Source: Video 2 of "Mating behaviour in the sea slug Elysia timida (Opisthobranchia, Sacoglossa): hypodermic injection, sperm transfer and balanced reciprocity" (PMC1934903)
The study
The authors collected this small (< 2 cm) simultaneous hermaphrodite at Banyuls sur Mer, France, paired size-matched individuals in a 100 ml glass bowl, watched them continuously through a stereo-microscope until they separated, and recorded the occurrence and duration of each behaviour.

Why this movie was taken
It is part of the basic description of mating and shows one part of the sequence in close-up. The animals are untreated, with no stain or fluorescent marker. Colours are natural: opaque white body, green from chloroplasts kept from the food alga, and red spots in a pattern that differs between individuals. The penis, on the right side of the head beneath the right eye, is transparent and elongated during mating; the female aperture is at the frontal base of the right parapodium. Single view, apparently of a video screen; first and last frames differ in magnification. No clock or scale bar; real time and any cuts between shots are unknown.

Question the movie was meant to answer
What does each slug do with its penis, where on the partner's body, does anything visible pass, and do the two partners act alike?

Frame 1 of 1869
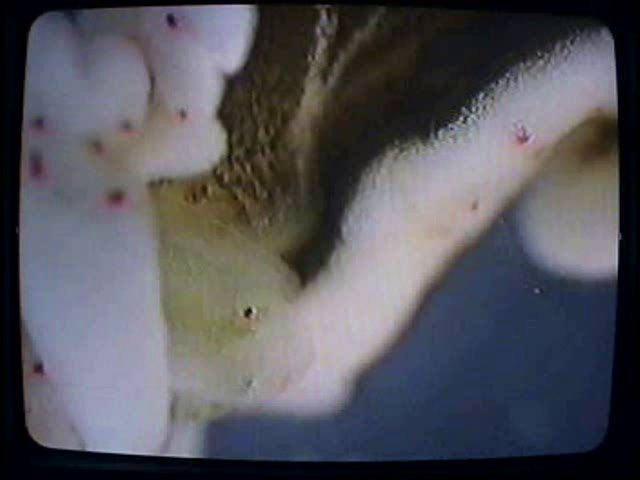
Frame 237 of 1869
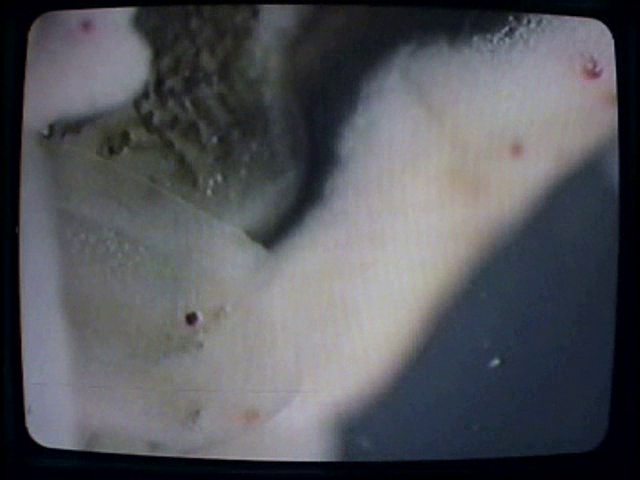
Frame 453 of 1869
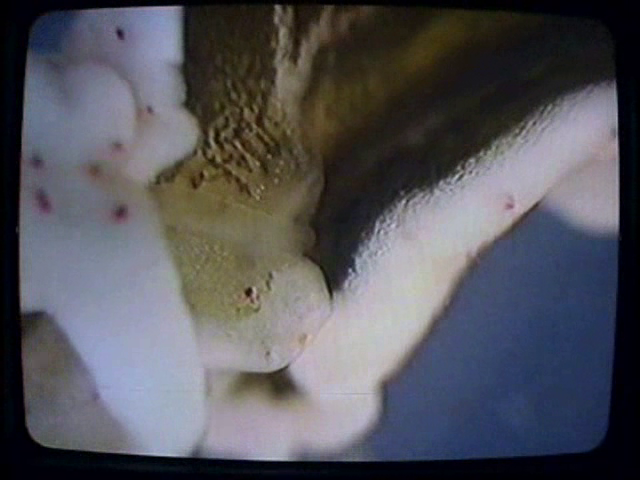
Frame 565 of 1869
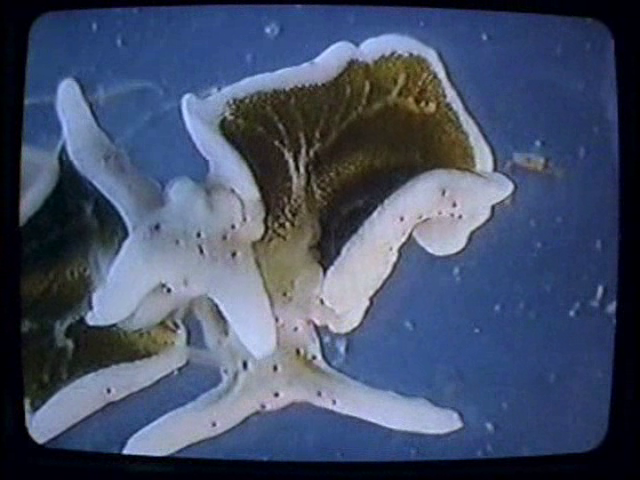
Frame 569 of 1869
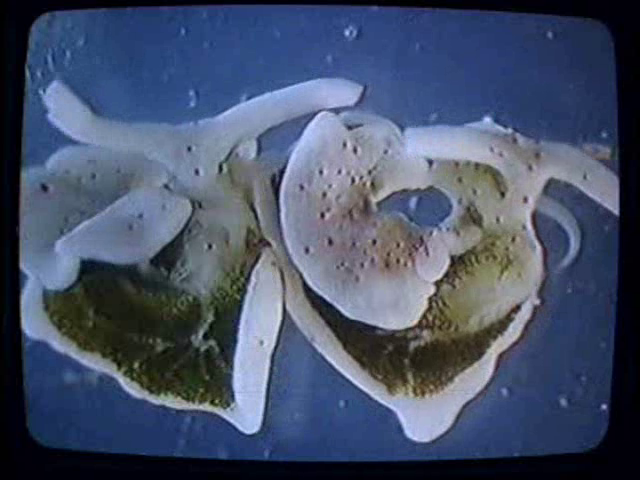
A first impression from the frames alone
A blunt, translucent finger draws back across the partner's neck and could be the upper slug's penis leaving a dorsal contact site. Frames 54-321 show a translucent structure with a sharp straight edge reaching the base of the white fold. By 374 its end is a blunt, rounded finger clear of the fold, and by 427-453 only low bumps remain. The notes call this slackening skin. Frames 534-565 suggest another reading: the upper slug's head points so that its right side, where the penis everts, borders this neck. A transparent shaft from there would lie where the finger lies and end on the dorsal side, away from the female aperture. Penetration through the body wall is known in sacoglossans. Against a penis, the finger is broad, part of the straight line persists at 427-453 after the end has withdrawn, and no hole or stylet is seen. Skin stretched and then released by hidden contact is a third possibility.

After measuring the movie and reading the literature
Slug's "retreating finger" is uncovered, not withdrawn
In one clip of mating sea slugs, a blunt see-through finger that seems to pull back across a slug's neck mostly stays put while a white body flap moves off it, so the clip does not show the partner's penis leaving.

The identity of the finger could not be tested directly: there is no unmated close-up or side view, and the inside of the band is too featureless to track. What can be tested is whether it moves.

In Elysia timida, partners lie right side to right side and stretch a transparent penis onto each other's back. The first reader saw a translucent finger on the lower slug's neck seem to pull back at frames 321-453 and asked whether it was the upper slug's penis leaving. This is one event in one animal.

The finger is real: a blunt, glassy end on the right margin of the lower slug's hump, faintly visible against the white parapodium at 317-329. The retreat is not confirmed. In frames registered to marks on the neck, the finger's steepest edge stays within 4 pixels of its median in 22 of 23 frames from 337 to 425, while the white fold moves 74 pixels away on the same line. Two neighbouring lines give 23 and 19 of 23, and other sets of marks give 20-23. The fold is the positive control. The parapodium uncovers a nearly stationary end; the camera then zooms out more than twofold by 481 and refocuses. The finger does end as a low bump, mainly because the flanks beside it fill out.

One measurement goes against this. A half-brightness edge dips inward by about 16 pixels at 385-421 and recovers by 445. The finger is going out of focus then, so blur is the likely cause, but a small, transient retraction is not excluded.

Most likely the finger is the creased flank of the lower slug's own pericardial hump. It matches the hump's colour, stays with the skin marks and is overlapped by the notum lobe. The hump is smooth at 809-945 and wrinkled at 1633-1801. What is very probably this slug's penis at 569-641 tapers to a thread. No similar finger was seen in sampled frames of Videos 1 and 3, though the views differ.

A penis lying still remains possible at about 15%: Figure 1C places the organ about here, and the clip is captioned "Hypodermic transfer". A bump raised by injection, like those the authors saw by SEM, has no direct support.

The biology behind the suggestion, dorsal contact followed by withdrawal, is a main result of the source paper. The withdrawal seen in this finger is an apparent motion, so the finding scores low.

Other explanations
1. A stationary penis of the upper slug lying on the hump, not withdrawing here. For: the band begins at the upper slug's head margin; Fig 1C draws the penis crossing from under the right eye to the partner's back; the clip is captioned "Hypodermic transfer". Against: blunt rather than thread-like end, overlapped by the notum lobe, no base or shaft seen leaving at 481-565. Not excluded: about 15%.
2. Penis actively withdrawing at 321-453, as proposed. Against: stationary edge with a working control. For: the half-brightness dip at 385-421, which recovers by 445 and coincides with defocus. About 5%.
3. Skin bleb raised by injected fluid. For: SEM bumps after injections in the paper. Against: no injection or white material seen; later hump smooth. About 5%, counted within the own-skin 75%.
4. Another structure or an unresolved mixture: about 5%.
Zoom and focus contribute to the later shrinking but do not cause the appearance at 341-361.

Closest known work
Nearest: PMC1934903 (opened, source). Same species and movie; already reports dorsal penis contact, injection away from the female aperture and withdrawal. What is left as new is only that this visible finger does not itself show the withdrawal.
PMC3425583 (opened, passages): Siphopteron quadrispinosum, translucent penes everted at the right front of the head and extragenital stylet injection. Differs in species, armed organ and injection into the foot.
PMC3898781 (opened, passages): cites the source paper for E. timida mating; nothing on this structure.
Other hits were read as titles and openings only; none described such a structure.

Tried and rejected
Raw template tracking of the tip slid along the edge; replaced by edge position in neck-registered frames.
Patch tracking inside the band failed for lack of texture.
Tracking the fold's red spot jumped between spots; fold-edge profile used as control.
Half-brightness edge disagreed with the steepest edge at 397-421 by about 10-16 px; kept and reported, as it is sensitive to blur and brightness.
Width as an argument against a penis was dropped: a rough comparison by eye put finger and penis base near each other.
Chaining magnification from 361 to 565 by red dots was unreliable, so no absolute size ratio is given.

